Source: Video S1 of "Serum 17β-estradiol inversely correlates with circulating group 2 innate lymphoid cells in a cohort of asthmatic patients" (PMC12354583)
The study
The authors compare control (CTL) and plcg2kd HL60 cells, following signalling and migration after exposure to chemoattractants such as fMLP.

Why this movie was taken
It is one of three calcium recordings at different fMLP doses (S1, 10 nM; S2, 1 nM; S3, 0.1 nM). By file number this is 10 nM; no label in the frames confirms the dose. Top row, CTL; bottom row, plcg2kd. Columns, left to right: green, red, transmitted light, merge. Green is the calcium indicator Fluo-4, loaded 30 min before. The red channel is not explained for this movie; in related movies a red dye, Alexa 594, was mixed with fMLP to show its arrival, and it probably does so here. fMLP was added at the beginning. The printed clock runs 0 to 60 s over 31 frames, about 2 s apart. Printed scale bar 20 µm (the caption says 50).

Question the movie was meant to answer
Does the calcium signal change after fMLP is added, and how do CTL and plcg2kd cells compare?

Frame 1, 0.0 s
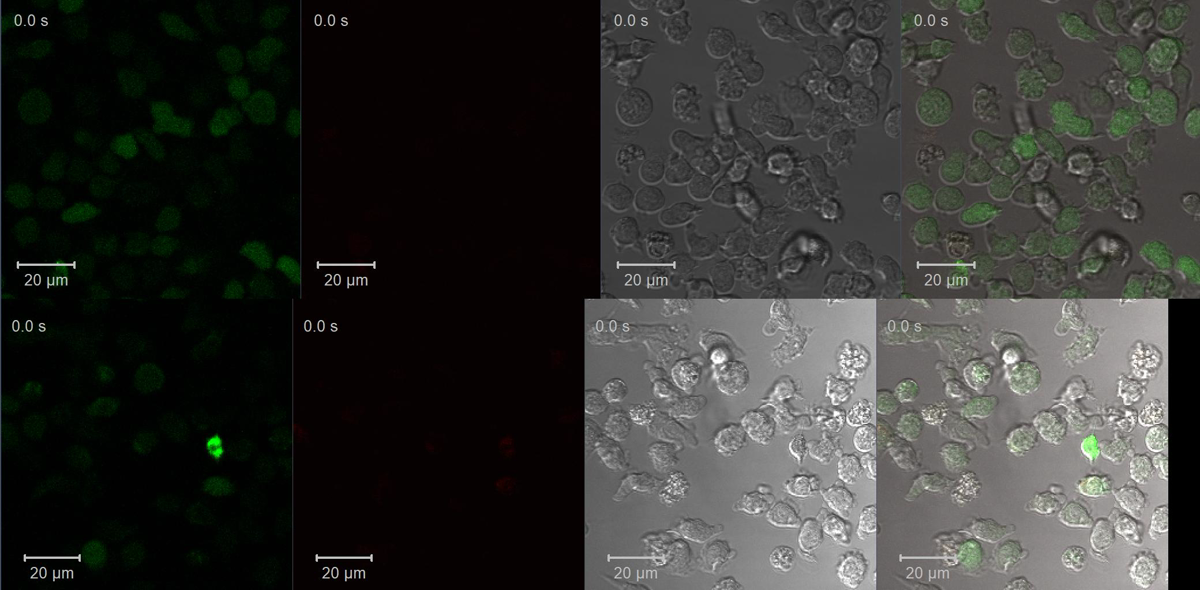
These are neutrophil-like HL60 cells, which detect fMLP, a bacterial-type peptide, through formyl peptide receptors coupled to Gi. In neutrophils generally, the released Gβγ activates phospholipase C, mainly PLCβ2/β3. PLC cleaves PIP2 into diacylglycerol and IP3; IP3 opens calcium channels in the endoplasmic reticulum, and store depletion then admits calcium across the plasma membrane. PLCγ2 is better known downstream of tyrosine kinases, so the knockdown asks whether this receptor's calcium response also needs it.

Both populations appear to be at or near baseline. Most CTL cells carry dim, diffuse Fluo-4 signal, and most plcg2kd cells are dimmer still. Fluo-4 is not ratiometric, so this difference could reflect dye loading or acquisition settings as well as resting calcium; each cell's change from its own starting level will be more telling. One small, pointed plcg2kd cell is already intensely bright, probably damaged or calcium-overloaded, and is a poor guide to the population. The presumed fMLP tracer shows no general rise, only faint cell-associated patches, so stimulus has probably not arrived in quantity. In both rows some cells are round and others elongated or ruffled, so some already have polarized shapes before any visible calcium response.

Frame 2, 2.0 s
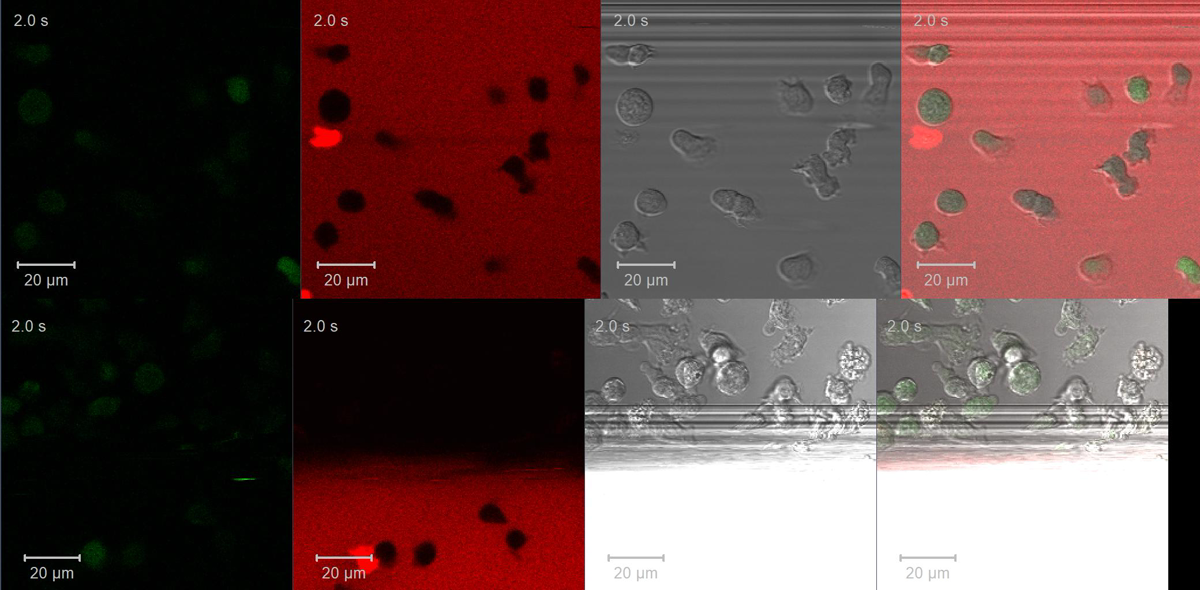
The stimulus has just arrived, but neither population shows a calcium rise yet. The presumed fMLP tracer fills the whole CTL field. Attached cells stand out as dark silhouettes, so their membranes exclude the dye, as expected for intact cells meeting fMLP at surface receptors. In the plcg2kd row, tracer appears only in the lower part. Because the image is probably scanned line by line from the top, that boundary likely marks addition partway through the scan, so these cells have had slightly less exposure than CTL.

The added fluid also sweeps many loosely attached CTL cells away, leaving a sparser, adherent subset. The very bright plcg2kd cell is gone from its place, with only a streak nearby, so it was probably dislodged.

Remaining CTL cells, including the large round one, keep dim Fluo-4 signal. Receptor, G-protein and PLC steps probably need longer to build enough IP3. Apparent drops in overall Fluo-4 mostly reflect lost cells.

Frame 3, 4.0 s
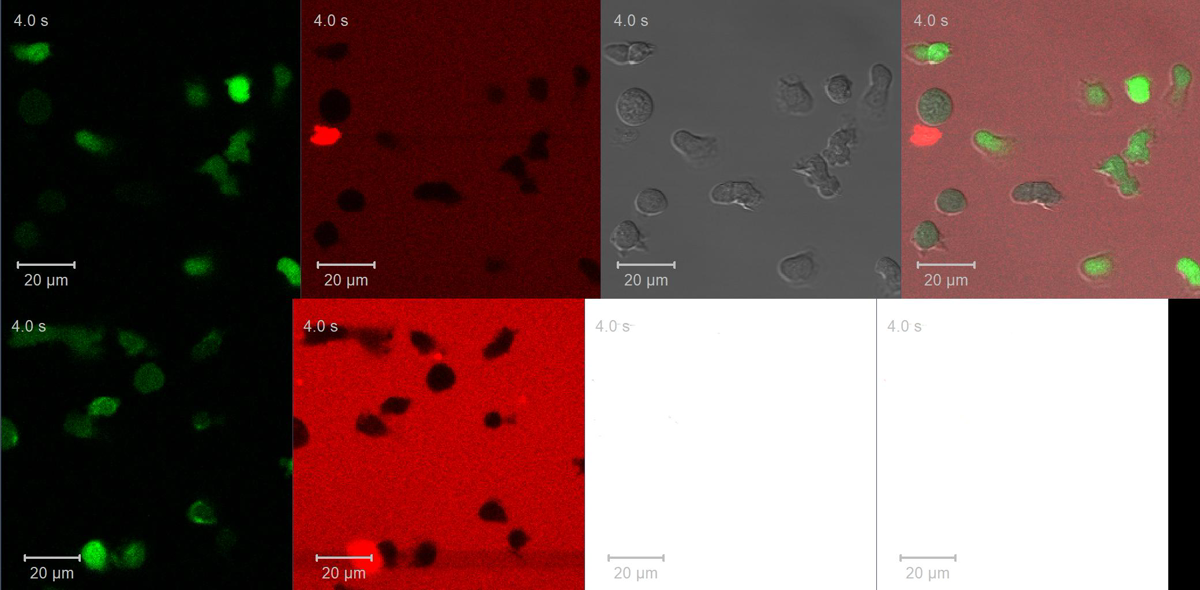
Calcium signalling has switched on within about one frame interval of the fMLP tracer filling the CTL field. Most polarized or ruffled CTL cells are now several times brighter in Fluo-4 while staying in place, with the small compact cell brightest. So fast a rise fits the receptor-Gβγ-PLC route, with IP3 probably releasing stored calcium first, though Fluo-4 cannot separate release from entry. Four CTL cells stay at baseline: the two smooth round cells, a two-lobed ruffled cell below the centre and a round cell with small projections. They may have fewer receptors, or be slower to build enough IP3.

The plcg2kd cells are responding too: one is strongly bright, and several show patchy or rim-weighted signal. Most look dimmer than the brightest CTL cells, but they also started dimmer and have likewise risen several-fold from their own baseline, so a smaller relative response is not evident. One small cell near the lower edge has risen only weakly. Tracer now surrounds them all, but many cells were swept away and the rest met fMLP slightly later. With transmitted light saturated, their shapes are readable only as tracer-excluding silhouettes.

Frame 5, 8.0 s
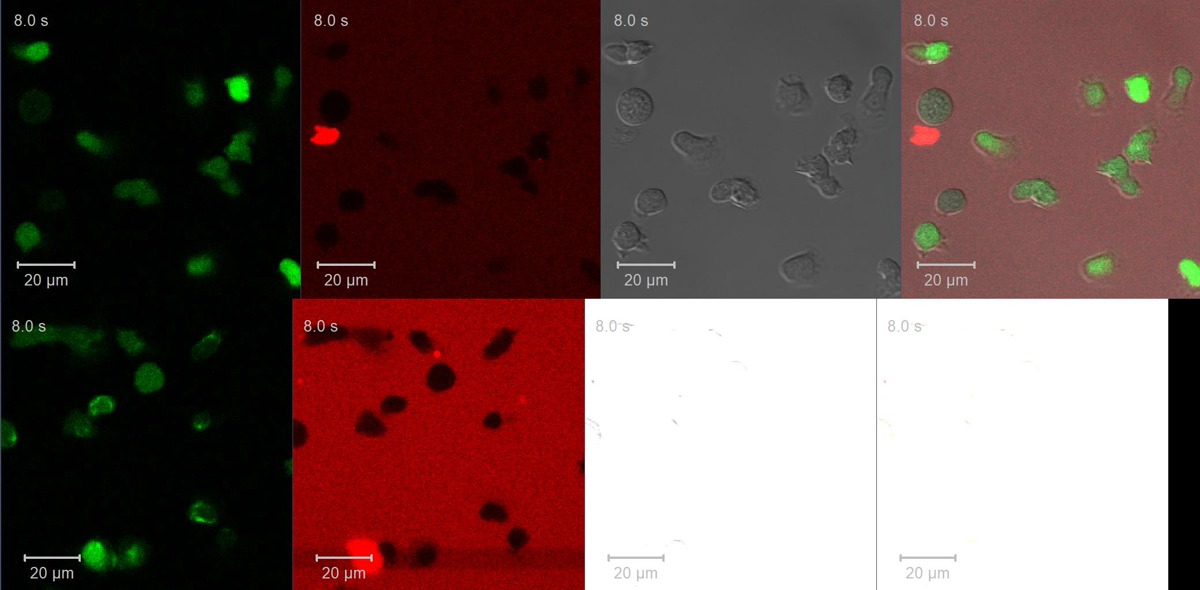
More cells are reaching full calcium signal, each with its own delay. Two CTL cells that were at baseline at 4 s, the two-lobed ruffled cell and the round cell with small projections, are strongly bright by 6 s and stay bright at 8 s, so both were loaded and responsive. Staggered onsets probably reflect how quickly each cell makes enough IP3 to trigger release, since calcium itself helps open IP3 receptors. Early CTL responders remain elevated, so stores and perhaps entry are still outpacing or matching removal by pumps. The two smooth round cells remain dim despite the same exposure.

The plcg2kd cells also keep building. The smooth round cell climbs from about 2.6 to 4.2 times its starting signal between 4 and 8 s, more gradually than the CTL latecomers, and the tailed cell and the upright one near the upper edge brighten by 6 s. Slightly later arrival of fMLP could explain part of this lag, as could slower IP3 production without PLCγ2. Bright rims or patches persist in several cells and could be uneven calcium or dye held in organelles. The small cell near the lower edge remains the weak responder.

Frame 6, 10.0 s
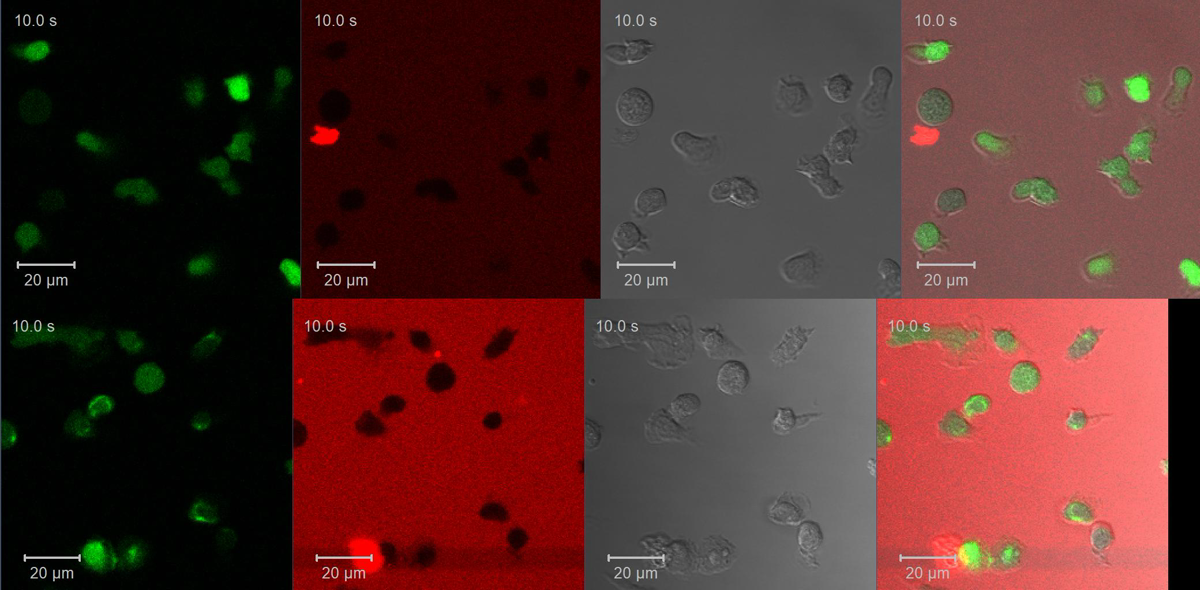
The calcium response is at or just past its crest, with cells out of step. The two-lobed CTL cell is at its peak, while the cell with projections has already lost about a quarter of the signal it reached at 6 s and several early responders have slipped by 10–20%. Pumps are therefore probably beginning to overtake release and entry, and no new CTL cells join. The smaller smooth round CTL cell stays dim but starts to push out a small lobe, so its edge can move without a large Fluo-4 rise.

In plcg2kd cells, the smooth round cell is only now reaching its peak, about four times its starting signal, while several others have begun to decline slightly. The bright rims and patches keep roughly the same positions, which argues against a travelling calcium wave and favours dye in organelles or a sustained local elevation.

With transmitted light readable again, most remaining plcg2kd cells look intact: some are widely spread with thin margins, one is ruffled and another has a long, thin tail. A granular body near the lower edge is filled with tracer and is probably a leaky dead cell. The shapes cannot be credited to fMLP, since some cells were already polarized and the intervening views were saturated. Thin, spread regions also hold less dye, so cell thickness may explain some of the unevenness.

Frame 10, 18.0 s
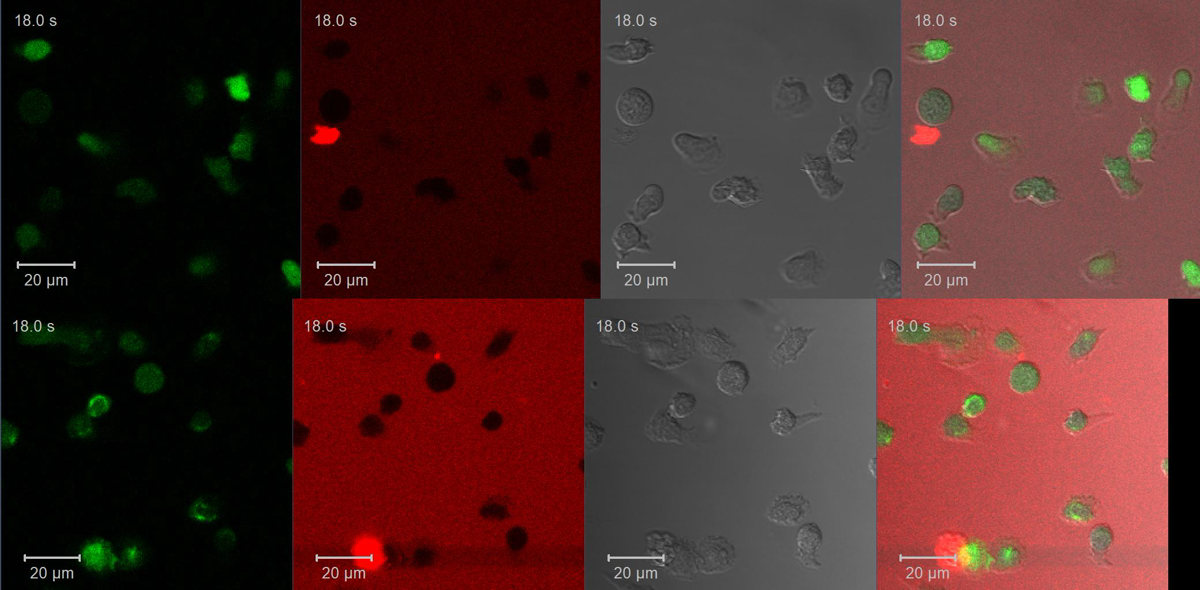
The calcium response is now subsiding in both populations. Responding CTL cells typically retain about 60% of their peak Fluo-4 signal and plcg2kd cells about 75%. The clearest evidence of calcium removal comes from cells that still exclude tracer fully: the two-lobed CTL cell and the one with projections are down to about half, and the smooth round plcg2kd cell to about two thirds. SERCA and plasma-membrane pumps are probably overtaking release and entry as stores run down and receptors desensitize. In flatter cells, such as the polygonal and lower spread CTL cells and the plcg2kd sheets, the silhouettes pale too, so part of their fading reflects cell material leaving the optical section. Tracer has weakened from its first surge but still surrounds the cells, so stimulus has not been washed out. The large smooth round CTL cell hardly changes, so bleaching is unlikely to explain the decline.

The smaller smooth round CTL cell has elongated over the last several seconds, with a lobe at one end, while its Fluo-4 signal stays flat and its silhouette dark. It is polarizing without a detectable calcium rise. In plcg2kd cells, the bright rim of one small round cell fades little, which favours dye trapped in organelles there, although sustained local calcium remains possible.

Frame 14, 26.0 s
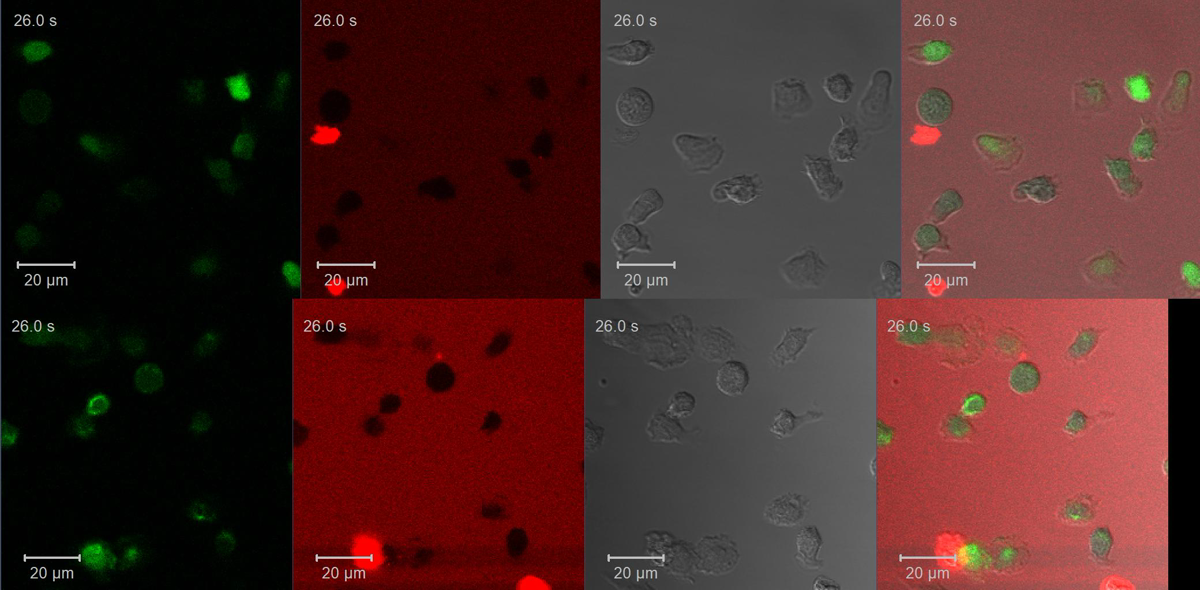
Calcium has returned close to baseline in several responders of both populations while cells spread. The two-lobed, ruffled CTL cell below the centre has lost nearly all its Fluo-4 signal within about 20 s of switching on but remains a dark tracer-excluding silhouette, so its calcium has probably been cleared by pumps. The CTL cell with projections and the smooth round plcg2kd cell also fade behind unchanged silhouettes, so the knockdown does not prevent clearance. The compact CTL cell remains clearly bright and the field-edge cell moderately so; recovery varies from cell to cell.

One small plcg2kd cell near the lower edge runs the other way. A weak responder until now, it has nearly doubled in Fluo-4 at its upper end since about 18 s, still in place and excluding tracer. This could be a slow, local calcium rise or dye-rich cytoplasm gathering there.

Several CTL cells are extending broader, thin margins. The plcg2kd cells can spread too: those near the upper edge flatten into wide, ruffled sheets, and one beside the large round cell loses both Fluo-4 signal and its dark silhouette. It has probably left the optical section, by thinning or focus drift, so its fading is not evidence of calcium removal. fMLP-driven Rac and actin assembly probably power this spreading.

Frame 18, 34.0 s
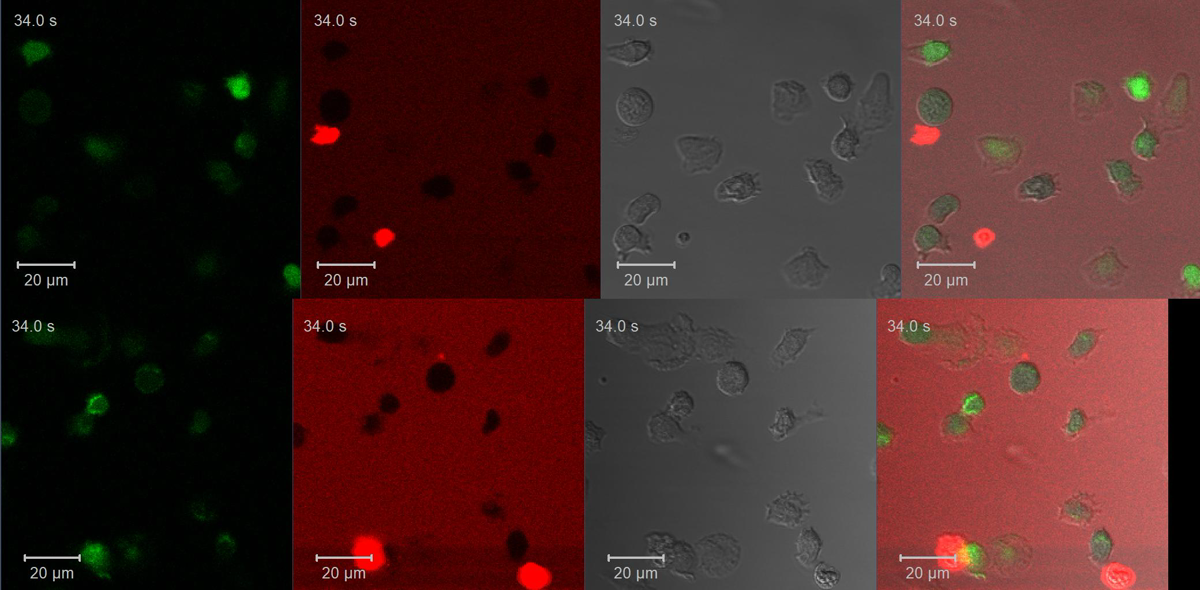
Calcium is now drifting down in most cells while they reshape their edges. The compact CTL cell, brightest since the start, is at about two thirds of its peak as its jagged outline rounds up, so even this persistent responder is probably clearing calcium, although rounding also changes how much dye lies in the optical section. The field-edge cell rebounds briefly by about 30% around 28–30 s, then fades again to roughly half its peak. A small calcium fluctuation could do this, but only part of that cell is in view. The ruffled CTL cell below the centre remains nearly dark in Fluo-4 yet extends spiky projections, so its protrusion does not need sustained high calcium.

The plcg2kd cells also remodel: one in the lower half develops a scalloped, ruffled margin while its Fluo-4 signal and silhouette both fade. Actin-driven protrusion, probably through Rac, therefore remains possible despite the knockdown. The rim-bright cell persists, and the small cell near the lower edge holds its late, one-sided brightening. No population-wide second rise appears.

A small tracer-rich body has entered the CTL field from the lower edge at roughly 3 µm/s, much faster than neutrophils crawl. It is probably a leaky dead cell or fragment carried by flow, unlike the attached cells that still exclude tracer.

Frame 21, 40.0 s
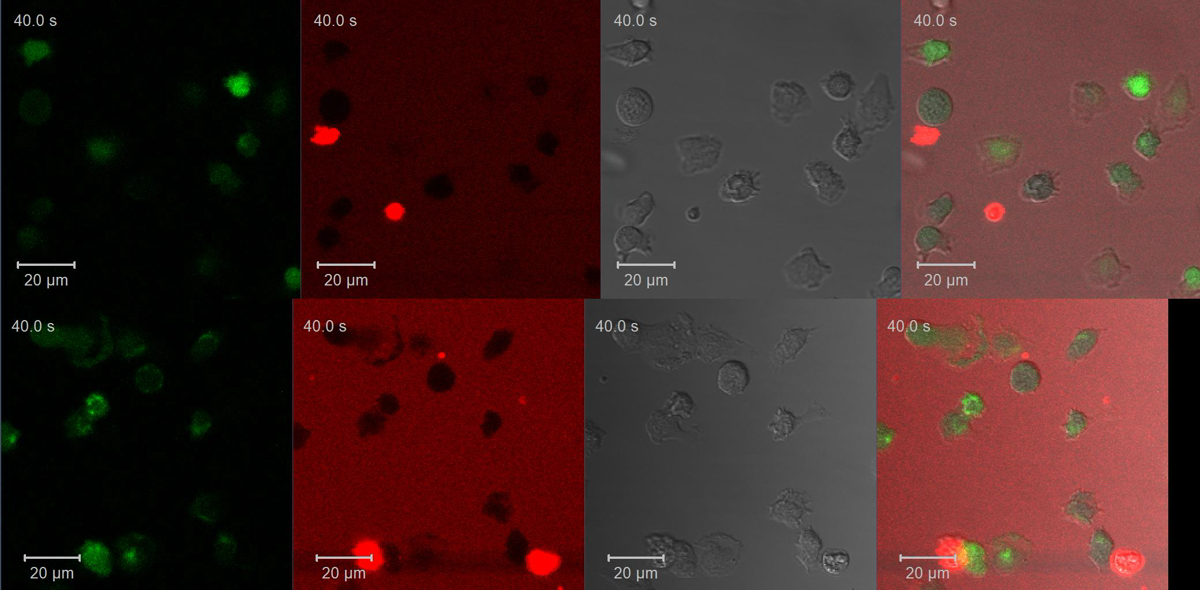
The plcg2kd cells seem to show a late calcium rise, but it is probably a change of focus. Between 36 and 38 s, Fluo-4 signal strengthens in several thin, spread cells at once, and the same regions reappear as tracer-excluding silhouettes, including a crescent-shaped margin near the upper edge. Calcium alone would not restore tracer exclusion. The thick round cell barely changes, and small tracer-bright specks come into view, so the optical section has probably moved nearer the coverslip, where flat cells lie. So sudden a return favours focus drift over flattening as the reason these cells faded. The thick round cell's earlier fall is different: its silhouette stayed dark throughout, so its calcium probably did come down.

The CTL cells show no matching rise. Most responders stay dim, while the compact and field-edge cells remain brighter. The ruffled cell below the centre draws into a rounder, frilled body with little Fluo-4 signal, so its actin-rich edge probably keeps remodelling without high calcium.

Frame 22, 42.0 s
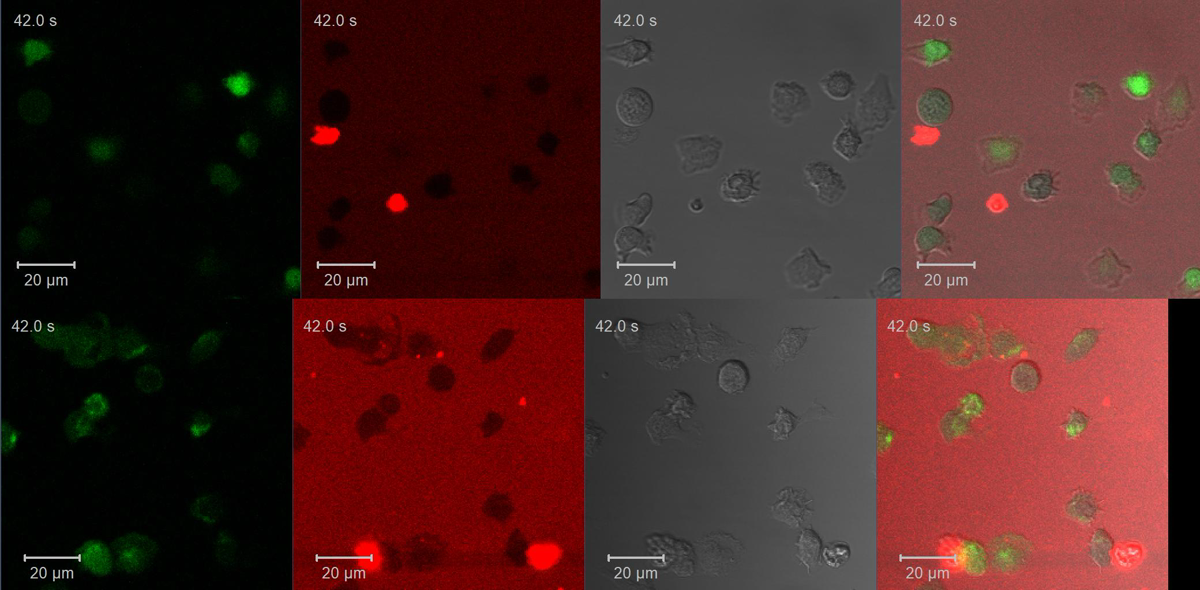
The plcg2kd cells are not mounting a second calcium response; the optical section is still settling toward their attached undersides. The flat sheets near the upper edge and the lower partner of the rim-bright cell gain area both in Fluo-4 and as tracer-excluding silhouettes. The thick round cell goes the other way, with dimmer Fluo-4 and a paler silhouette, as expected if it touches the glass only narrowly. Opposite changes in flat and round cells strengthen the focus explanation from 40 s. The tailed cell's signal looks more concentrated, but one cell during a focus shift is weak evidence for a calcium rise.

The new view shows how widely some plcg2kd cells have spread. Tracer lies between one cell body and its crescent-shaped margin, so that margin probably arches over or encloses fluid. Tracer-bright dots there could be debris or, less certainly, fluid being engulfed.

CTL cells barely change: the compact and field-edge cells stay bright and the others dim.

